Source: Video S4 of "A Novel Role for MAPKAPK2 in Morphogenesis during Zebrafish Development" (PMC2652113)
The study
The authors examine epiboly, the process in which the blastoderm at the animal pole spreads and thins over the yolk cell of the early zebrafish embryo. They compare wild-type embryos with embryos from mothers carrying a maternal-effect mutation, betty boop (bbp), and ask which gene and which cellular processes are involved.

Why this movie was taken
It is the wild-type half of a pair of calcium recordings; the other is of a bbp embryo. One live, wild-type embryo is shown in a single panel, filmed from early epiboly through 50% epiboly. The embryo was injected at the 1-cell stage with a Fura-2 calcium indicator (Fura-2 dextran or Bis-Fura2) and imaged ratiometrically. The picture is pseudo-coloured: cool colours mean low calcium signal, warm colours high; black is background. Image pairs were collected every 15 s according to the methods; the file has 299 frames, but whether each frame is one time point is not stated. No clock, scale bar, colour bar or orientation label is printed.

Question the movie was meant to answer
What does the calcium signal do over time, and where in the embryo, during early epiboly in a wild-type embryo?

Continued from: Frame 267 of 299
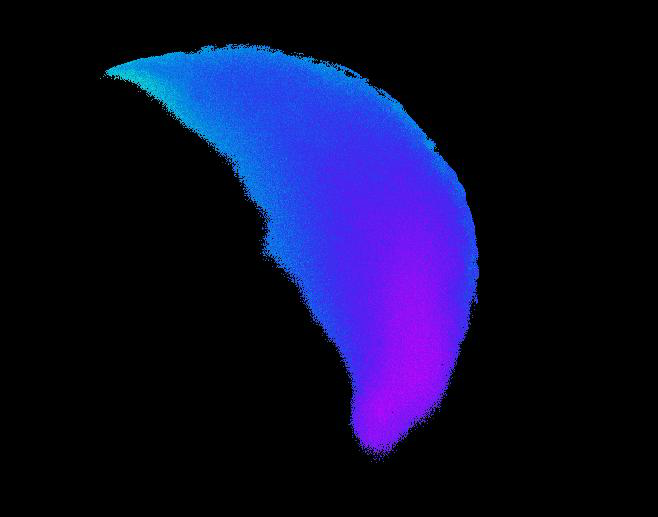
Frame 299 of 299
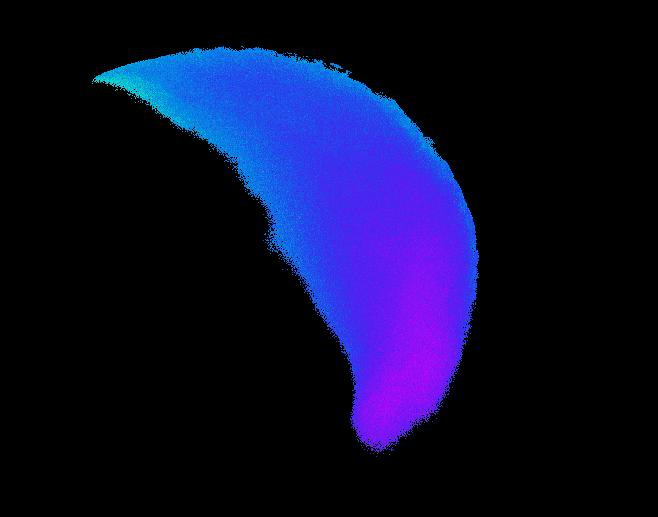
The blastoderm thins and spreads more clearly here. Its yolk-facing border moves away from the yolk by about two percent of the cap's length while the outer flank stays nearly fixed, so the mid-cap loses about 5% of its thickness in eight minutes, if each frame is one time point. The thin-tipped margin advances by about two to three percent of the cap's length and bends toward the yolk, while the blunt margin retreats by less than one percent. The flank bump and other mid-flank features stay in place, so a roll of the whole embryo explains this poorly. Yolk doming, deep-cell rearrangement and enveloping-layer spreading fit better, though no cells are resolved.

The lowest-ratio zone withdraws gradually toward the blunt margin. Thinning tissue, slow signal drift or a slight rise in resting calcium could do this. The thin tip's raised ratio simply travels with it.

This wild-type embryo ends near its starting baseline, with no sustained surge or marginal wave, and no cell transient resolved in this interval. If each frame is 15 s, the roughly 75-minute recording fits early to 50% epiboly. Spreading here therefore needs no large calcium signal visible at this resolution; brief or small ones could be missed.

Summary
In zebrafish epiboly, the deep cells intercalate and the blastoderm thins while the enveloping layer, anchored at its margin to the yolk syncytial layer, spreads over the yolk. Other work finds about as many deep cells moving inward as outward between sphere and 50% epiboly, so intercalation need not be directed toward the surface (PMC3744077). Yolk microtubules and, later, marginal actomyosin, which calcium can regulate, also drive spreading; none is resolved here. Over about 75 minutes at 15 s per frame, the mid-cap thins by roughly 11–19%, its yolk-facing border becomes more concave, and the cap's reach around its own circle of curvature grows from about 170° to 185°, so the cap wraps the yolk further. Thinning is slow for the first 45 minutes, about 3%, and faster in the last 30, about 13%. The first and last frames have similar ratio levels, so threshold changes explain this less well than they explain individual small steps. A tilt could still contribute, because the outline is a projection and the thin-tipped margin advances most. The Fura-2 ratio keeps one graded pattern. It steps down at about 10.5 minutes, up at 13.75, down at 44.75 and up at 66.5, probably from acquisition rather than cells. An abrupt disturbance near 52 minutes reverses by the next frame.

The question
The movie answers mostly. The blastoderm's calcium signal stays near a low baseline: the ratio is lowest inside the cap toward the blunt margin and highest at the thin tip, with modestly raised rims (frames 1, 179 and 299). No sustained rise or marginal wave is resolved. One candidate local transient appears: a patch of the outer flank, probably one or a few enveloping-layer cells wide, rises from about frame 174, peaks near 181 and fades by 188. A speck at frame 85, lasting one frame, is too small and brief to count. The lower levels in frames 55 and 211 belong to whole-cap steps (41–43, 55–56, 179–180 and 266–267) without a focus or front, and the rim change at frame 210 is gone by 211. The companion betty boop recording shows many local flashes, mostly near the yolk-facing margin and some inside the cap, so frequent events of that size should have shown here. That is one embryo of each kind. Smaller or very brief signals, or signals in the largely dark yolk cell, cannot be excluded, and without a ratio scale the movie gives no concentrations.

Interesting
1. The thin-tipped margin keeps a higher ratio than the blunt margin throughout. This could be a standing regional calcium difference, but dim edges or uneven excitation are as likely; the betty boop recording also has raised margins and an off-centre low zone with dropout. Confidence in a biological cause: low. Test: rotate the embryo between recordings, map a calcium-insensitive dye, and calibrate the ratio.

2. The cap thins and its yolk-facing border deepens, mostly after 45 minutes, without a visible tissue-wide calcium surge. Doming and deep-cell intercalation may need only resting or brief local calcium. Confidence: moderate for the shape change, low for what calcium it requires. Test: image membranes with a fast genetically encoded calcium sensor, then buffer calcium separately in blastoderm and yolk.

3. The flank patch at frames 174–188 lasts about three and a half minutes and keeps its contrast through a whole-cap step. It could be an enveloping-layer calcium transient or a passing change in dim edge tissue. Confidence in a calcium cause: low to moderate. Test: view the enveloping layer face-on with a membrane marker and a calcium sensor.

4. At frame 210 opposite rims change in opposite directions while the outline jumps, then recover by 211. A brief blastoderm or yolk-cell contraction could do this, but a passive knock or roll is equally plausible. Confidence: moderate for movement, low for contraction. Test: fast brightfield imaging with the embryo held still and yolk actomyosin labelled.

